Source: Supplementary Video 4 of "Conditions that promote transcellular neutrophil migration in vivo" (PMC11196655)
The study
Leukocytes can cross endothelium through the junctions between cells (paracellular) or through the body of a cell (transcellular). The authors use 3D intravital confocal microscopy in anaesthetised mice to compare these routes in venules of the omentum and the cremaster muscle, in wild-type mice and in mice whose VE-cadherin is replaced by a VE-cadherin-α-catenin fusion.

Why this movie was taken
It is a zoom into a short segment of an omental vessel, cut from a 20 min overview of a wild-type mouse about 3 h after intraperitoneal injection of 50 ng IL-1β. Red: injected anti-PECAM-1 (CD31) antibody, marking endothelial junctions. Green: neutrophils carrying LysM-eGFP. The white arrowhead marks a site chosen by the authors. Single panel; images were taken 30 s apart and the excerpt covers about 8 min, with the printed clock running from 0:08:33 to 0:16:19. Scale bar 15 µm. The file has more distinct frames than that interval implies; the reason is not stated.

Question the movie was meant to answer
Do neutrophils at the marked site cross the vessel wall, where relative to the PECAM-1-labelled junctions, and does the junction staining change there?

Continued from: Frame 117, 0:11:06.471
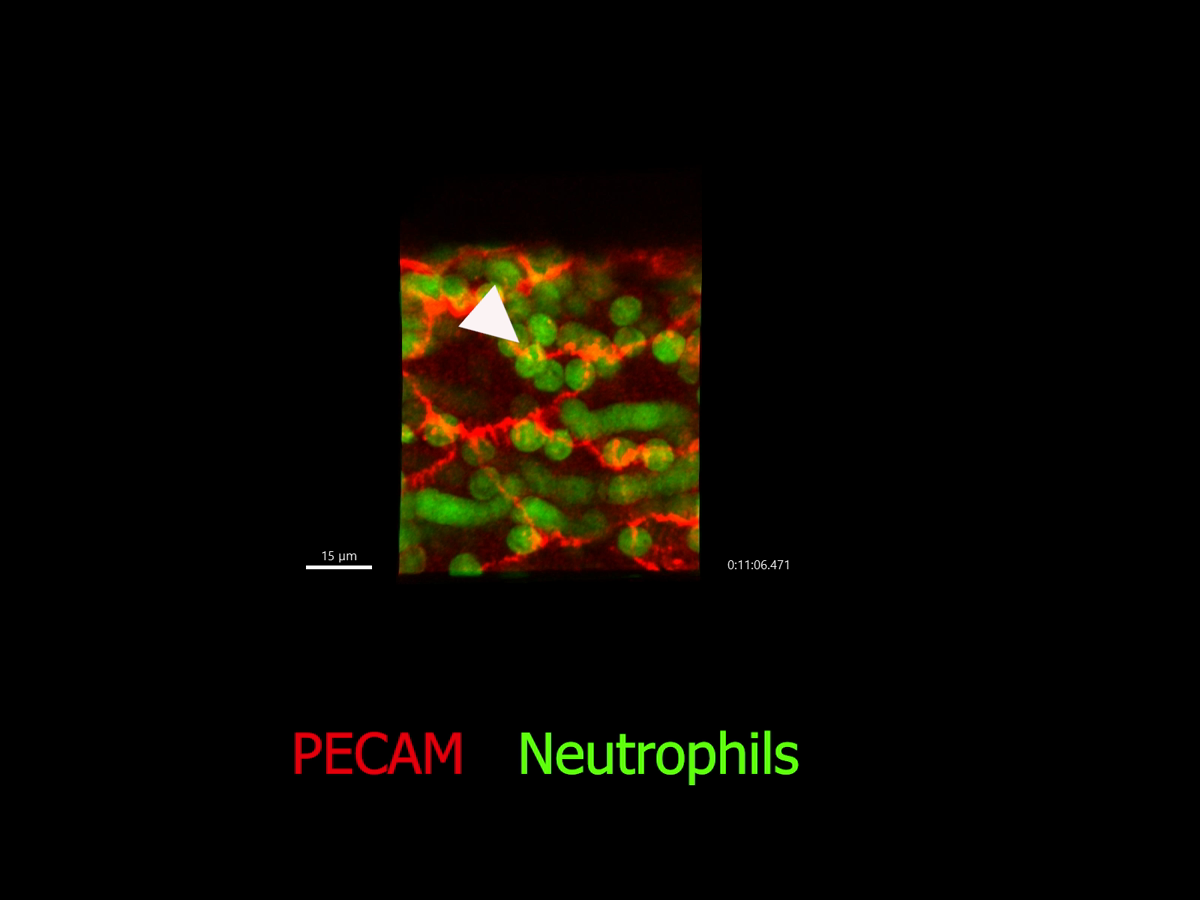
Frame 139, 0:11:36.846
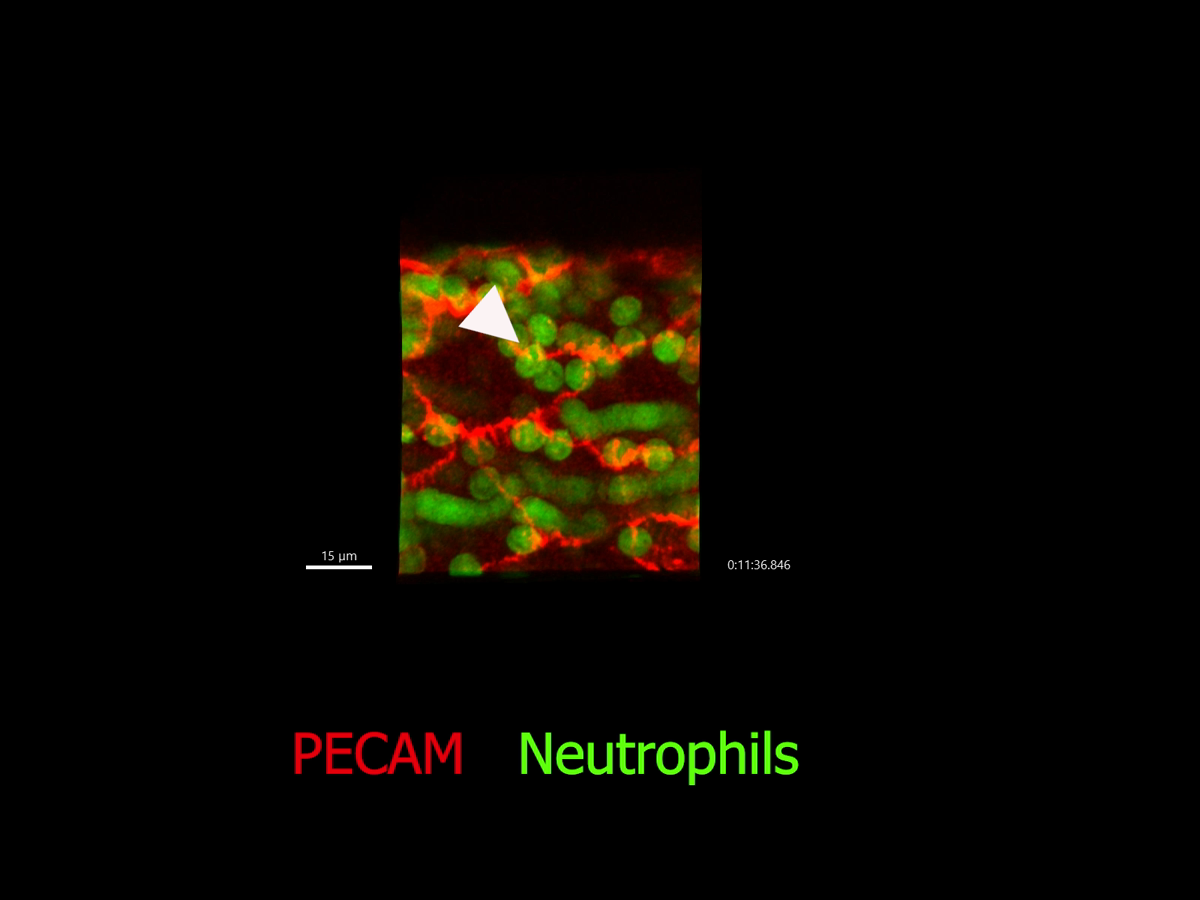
Neither the neutrophils nor the endothelial borders visibly change over these 30 s. Even the long axial streaks, left by cells that were probably moving through the lumen, stay fixed, so this is almost certainly one stack held while the clock runs. The narrow PECAM-1 gap at the arrowhead neither widens nor closes here; the evidence that it lasts is its presence in two successive stacks, not this stillness.

The same stack offers a comparison. On the continuation of the toothed border, PECAM-1 appears as a thick curve over one of two neighbouring round neutrophils. That part of the border has kept the same scalloped pattern since the start, with no gap in it, so the curve is the junction's own shape seen across a neutrophil resting on it. Curved staining over a neutrophil therefore means little by itself; a new gap in the line, as at the marked site, is the better sign that a junction is parting. Passage is still unproven.

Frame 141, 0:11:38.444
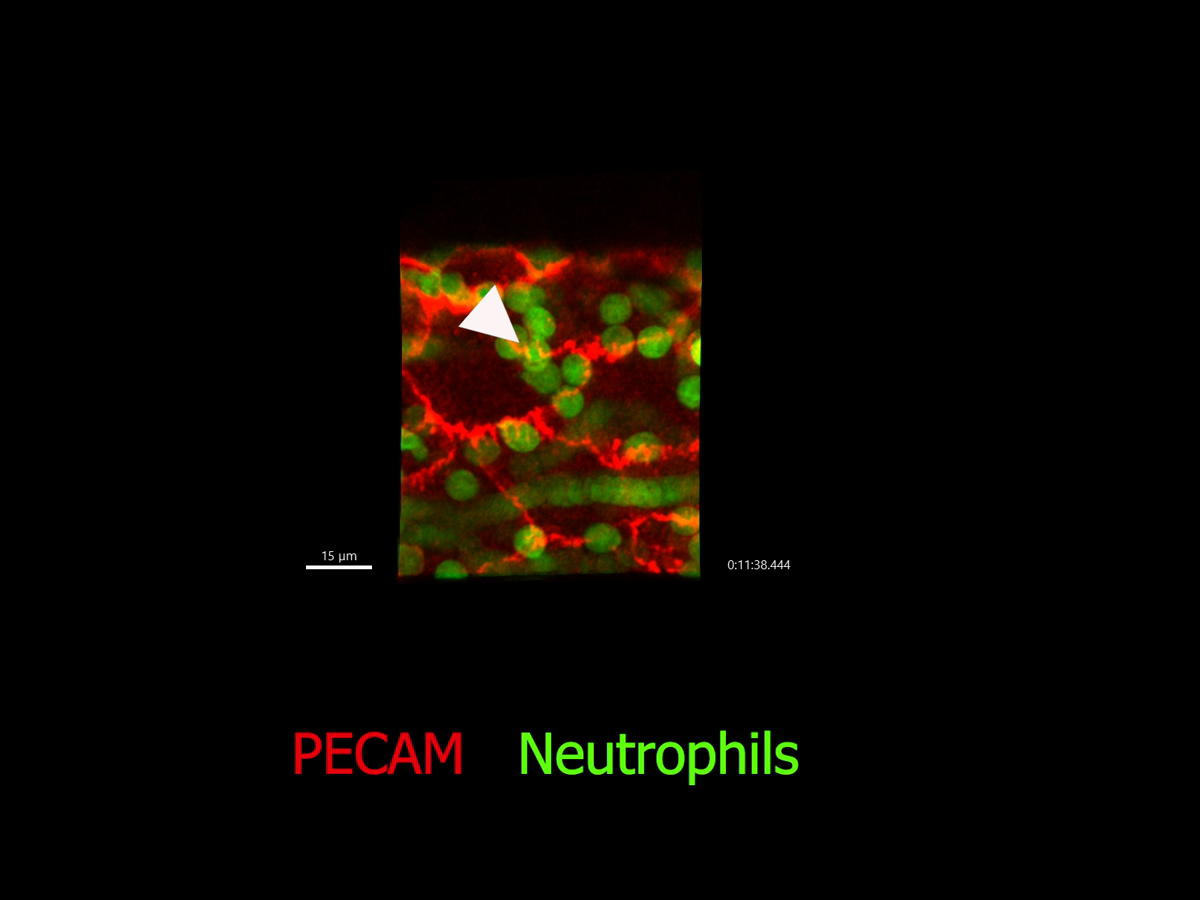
The neutrophil at the marked border is now probably pushing into the parted junction. With the stack refreshed (so probably about 30 s on), the PECAM-1 gap is in the same place but more distinct, about 3 µm from rim to rim, with a bright neutrophil core between its arms. The cell beneath, earlier mostly on one side of it, has shifted about 2 µm toward the gap and looks narrower. A cell squeezing through would do this, but tilting or partial masking by its neighbours could look similar. The gap interrupts the labelled border, which runs on along both sides and partly under the arrowhead, favouring a junctional route, although passage is not yet shown.

The neighbour below has broadened with an irregular edge, possibly spreading. On the toothed border's continuation, a neutrophil has left and the PECAM-1 beneath it keeps its scalloped pattern, so that cell rested on the junction without opening it. New axial streaks show lumenal traffic continuing.

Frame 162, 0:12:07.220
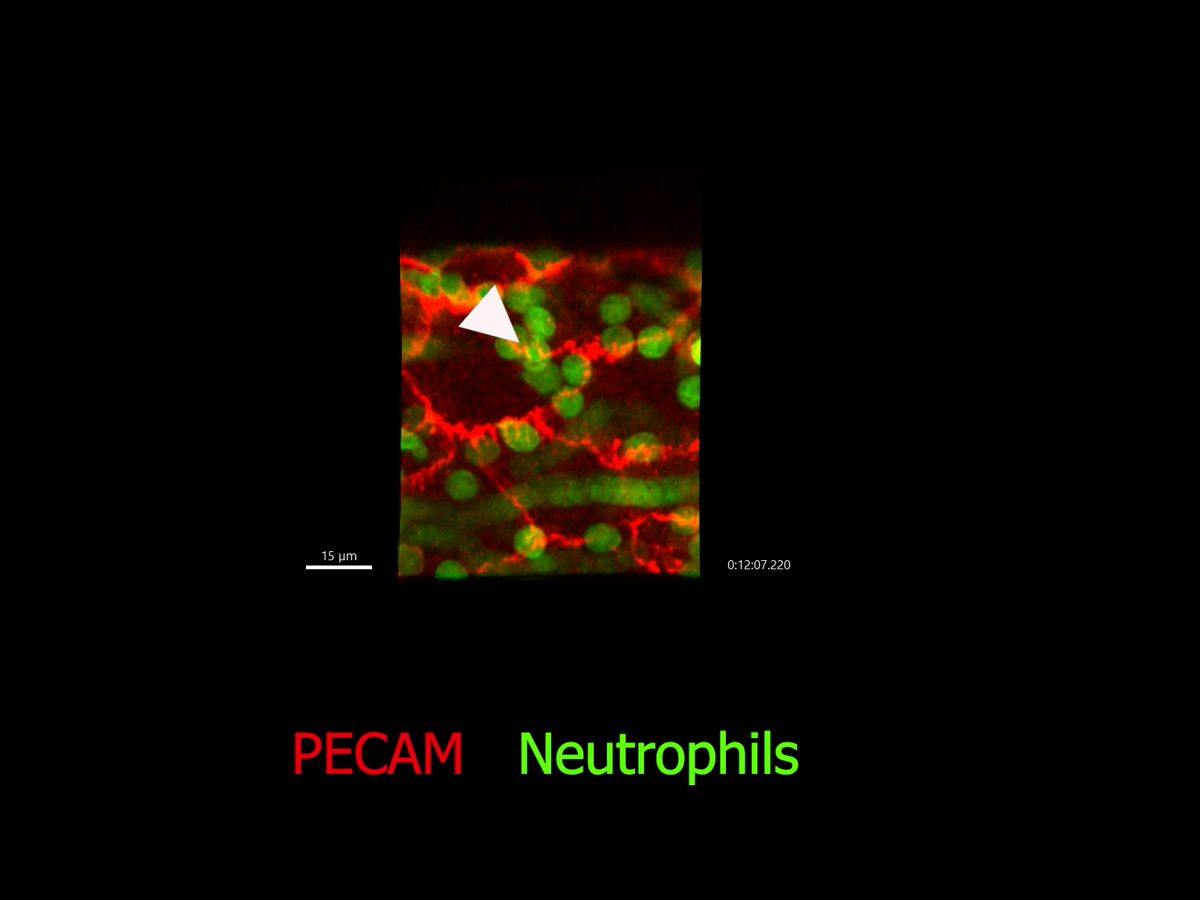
Neither the neutrophils nor the endothelial borders visibly change over these 29 s. The axial streak left by cells probably moving through the lumen also keeps its exact shape, so this is almost certainly one stack held on display. The marked gap has now been present in three successive stacks, about a minute of biology, but its unchanged size here does not mean the neutrophil has stalled in it.

The held stack does show neutrophil signal on both sides of the gap and in its centre. One cell caught part-way through a narrow opening would look like this, but so would two or three crowded cells overlapping in depth. Just beyond it, two round neutrophils lie against the branching border, whose beaded line seems to follow their rims. That border runs along the same course as before they arrived, so they are probably in contact with it and not bending or opening it. A junctional route remains the better guess at the marked site, but passage is still unproven.

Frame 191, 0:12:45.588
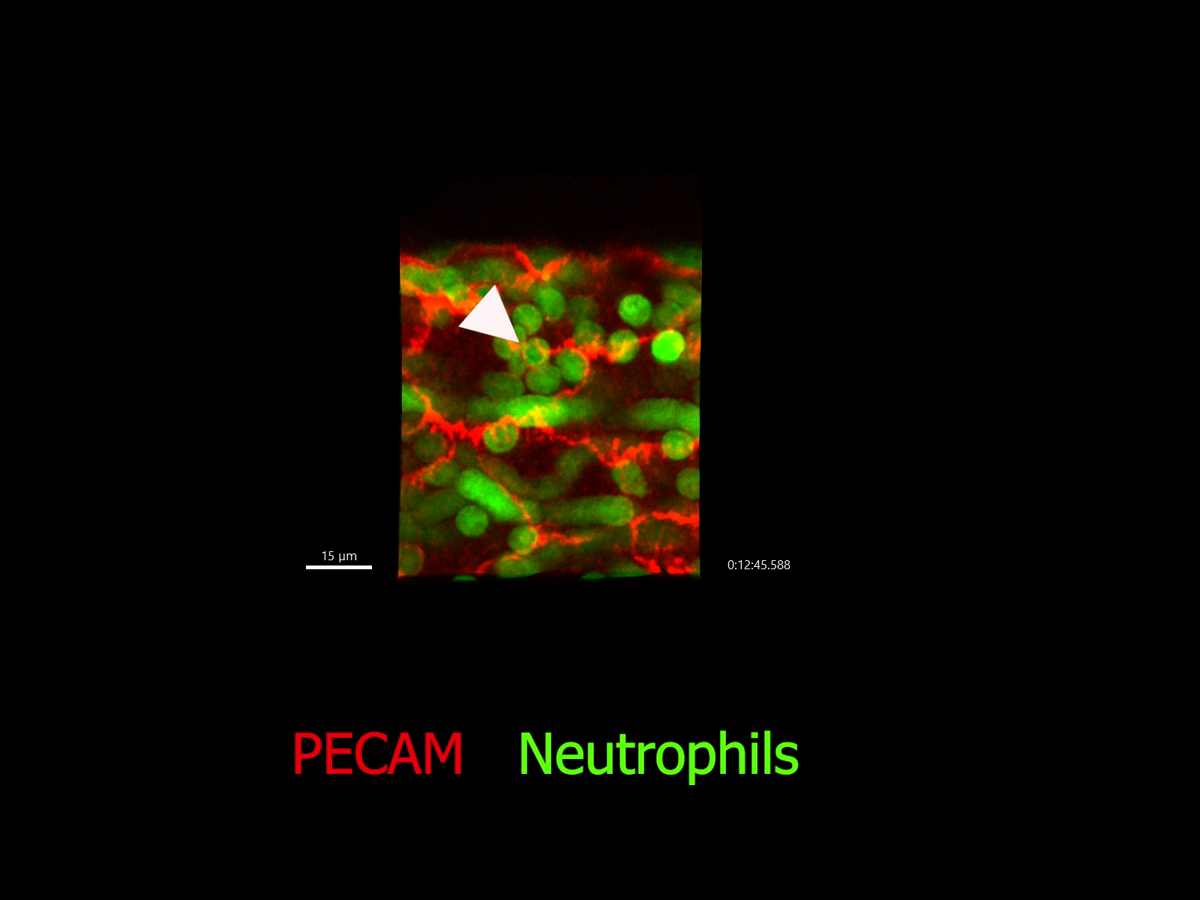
The endothelium at the marked site now has a PECAM-1-lined pore with a neutrophil in it. Over two stack refreshes (probably about a minute), the gap has widened to a nearly complete ring about 5 µm across around a neutrophil core. Inside the ring PECAM-1 falls below even the faint level on the endothelial surface, so the sheet itself is probably open there, which a bent border over crowded cells would not explain. The ring sits on the former line of the border, which continues on both sides of it, strongly favouring parted junctions over a pore through a cell body. In this projection, neutrophil signal inside the ring does not show that the cell has reached the far side.

The cells beneath it have been rearranged or replaced, so I can no longer tell which belongs to the ring. On the toothed border, a neutrophil moved about 4–5 µm along it under unchanged PECAM-1 teeth, which suggests crawling without crossing. Changing axial streaks show that lumenal traffic continues.

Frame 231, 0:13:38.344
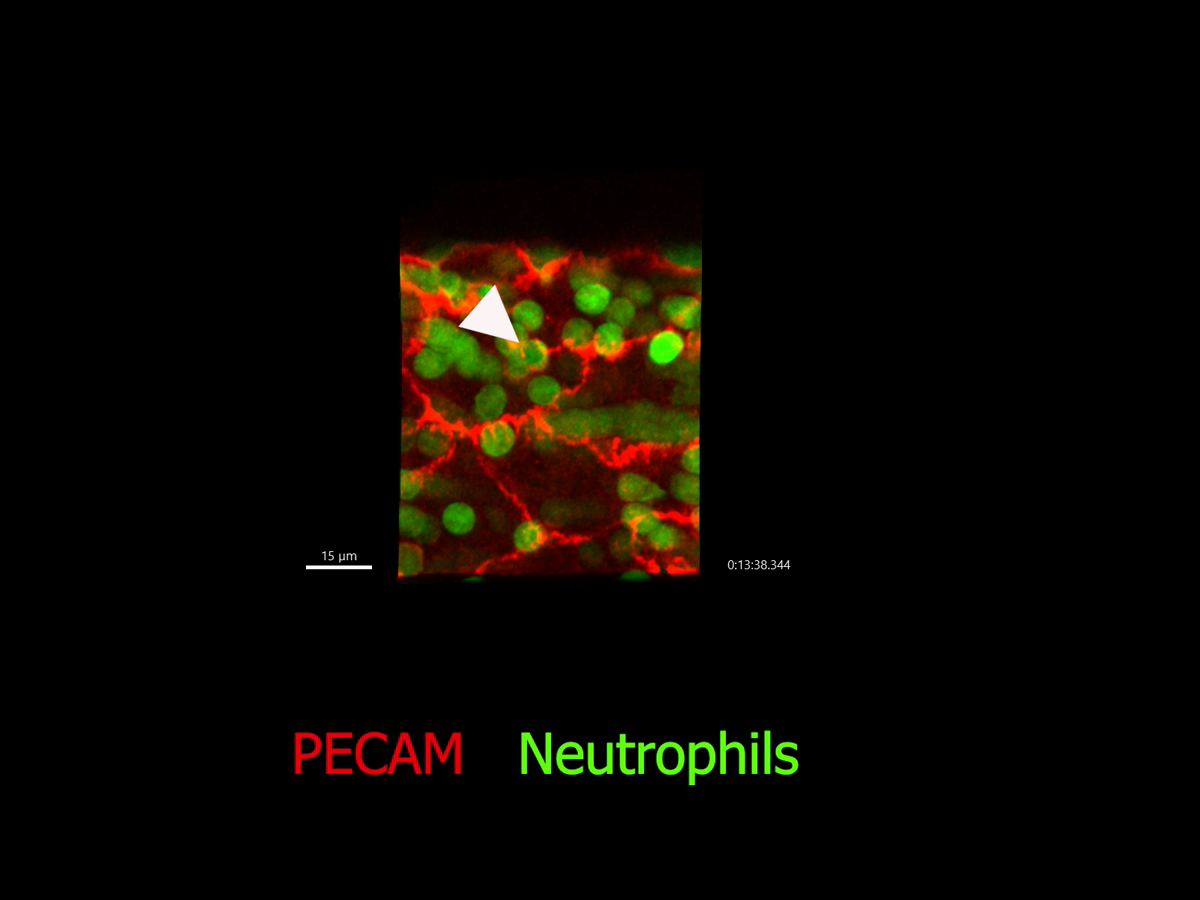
The PECAM-1-lined pore at the marked site persists, and the neutrophil is probably beginning to emerge from it. Across one stack refresh (probably about 30 s), the opening stays within about 1 µm of its place on the border and becomes slightly broader, although the cells around it were reshuffled, so chance overlap with passing cells is less likely. The dim neutrophil signal just outside the ring is now edged by a faint PECAM-1 arc that starts at the rim. Such an edge would be expected if the front of the cell is already under the endothelium, wrapped by endothelial membrane or carrying labelled PECAM-1, but a neighbour under a bent border could look similar.

A neighbouring neutrophil has left the adjoining border, which remains continuous. On the toothed border, the PECAM-1-overlain neutrophil moved only about 1 µm, while axial streaks were replaced. At a three-cell corner farther across the vessel, where a neutrophil has been lodged since about 10:04, a small gap is now visible in the PECAM-1, so a second junction may be parting. Complete passage is still unproven.

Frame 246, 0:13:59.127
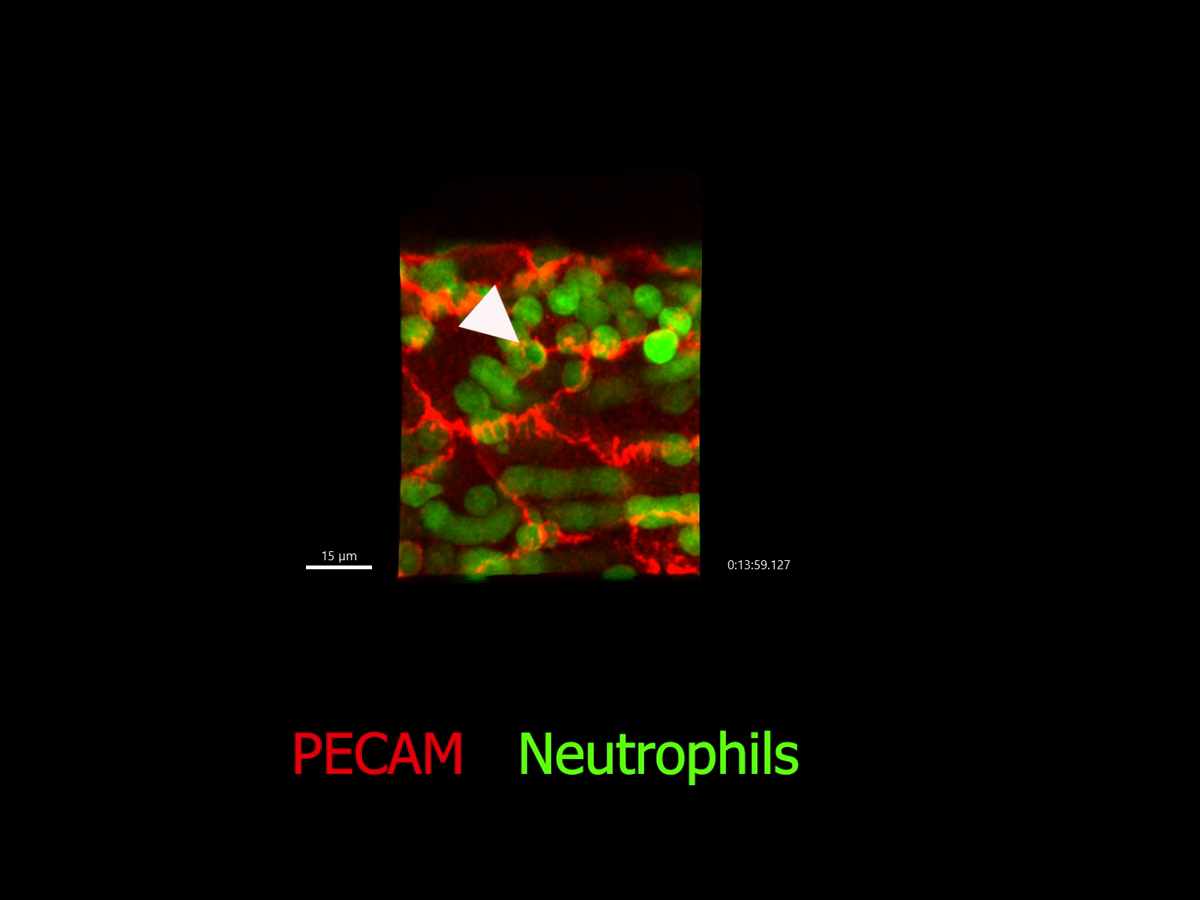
The marked neutrophil remains part-way through the wall, in a pore that holds through another stack refresh (probably about 30 s). The opening stays within about 1 µm of its place on the border. Its outline is now a cleaner oval, with the strongest PECAM-1 on the side facing the longer visible stretch of border and only a modest neutrophil signal inside. The dimmer signal just outside the ring also persists, still edged by faint PECAM-1, while nearby cells were replaced, so it probably belongs to the same cell, although an arrested neighbour could look similar. Complete passage is not yet shown.

At the three-cell corner farther across the vessel, the PECAM-1 has parted more clearly. A round neutrophil sits over a gap, and on the other side of the bright junction a small neutrophil profile has appeared inside a thin PECAM-1 ring, so a second cell is probably squeezing through there. Nearer the marked site, a neutrophil lies against the branching border with no gap in it, and on the toothed border the unchanged teeth cross a neutrophil that lies about 2–3 µm from the earlier one. These look like contact or crawling only.

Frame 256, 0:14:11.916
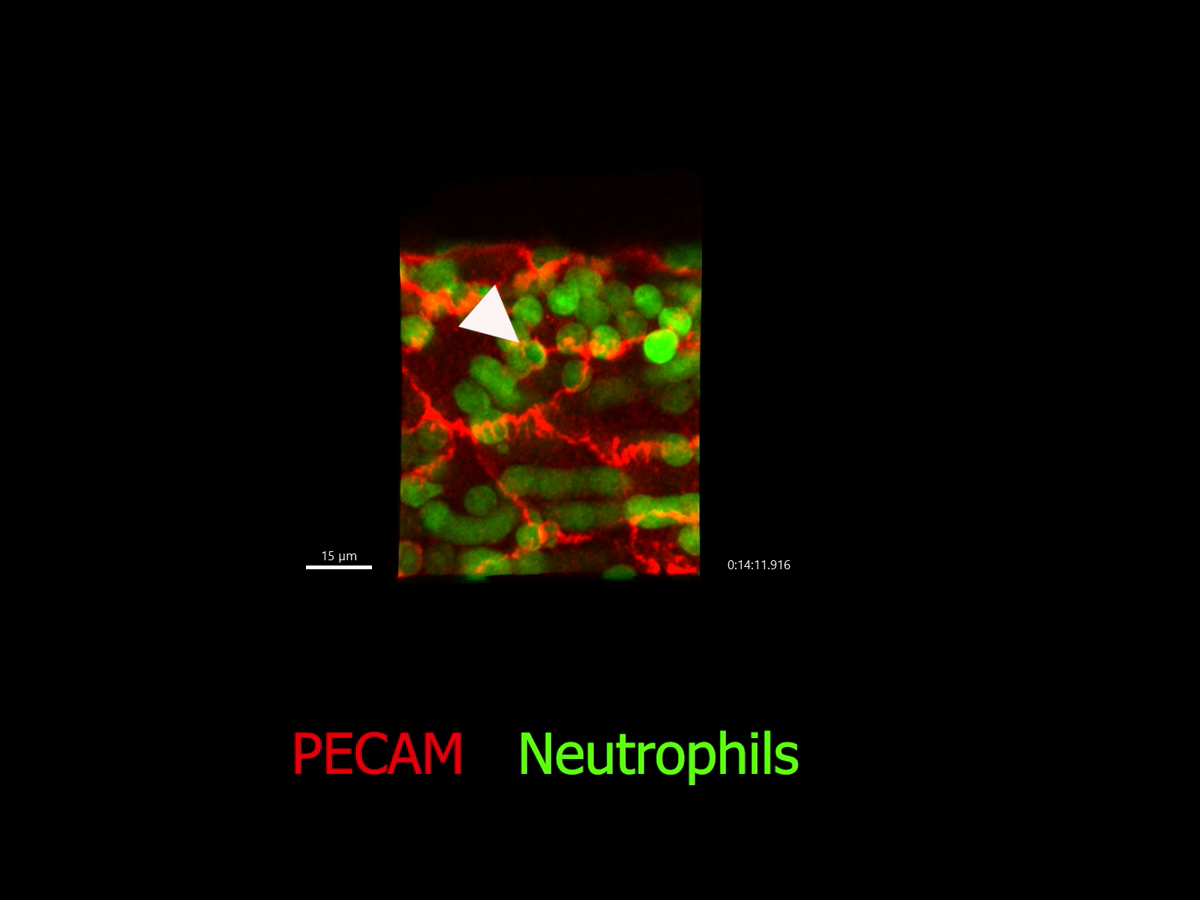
Neither the neutrophils nor the endothelial borders visibly change over these 13 s. The axial streaks, probably left by cells moving through the lumen, keep their exact outlines, so this is almost certainly one stack held while the clock runs. The ring's stillness therefore adds nothing to the case for a stable pore, which rests on its persistence across earlier refreshes.

The held stack does allow a size comparison. The PECAM-1-lined oval is about 5 µm across from rim to rim, narrower than the 7 µm or so of nearby round neutrophils, so a neutrophil using it has to narrow there. Pores of about 4 by 6 µm are reported for neutrophils crossing cultured endothelium [PMC4737874]. The dimmer, faintly PECAM-1-edged signal beside the ring is probably the part already under the endothelium, although a neighbouring cell partly hidden behind the rim could look similar. By contrast, the neutrophil on the branching border has PECAM-1 mainly along one flank, more like contact than an opening. The pore's place on the border line favours a junctional route, but complete passage is still unproven.

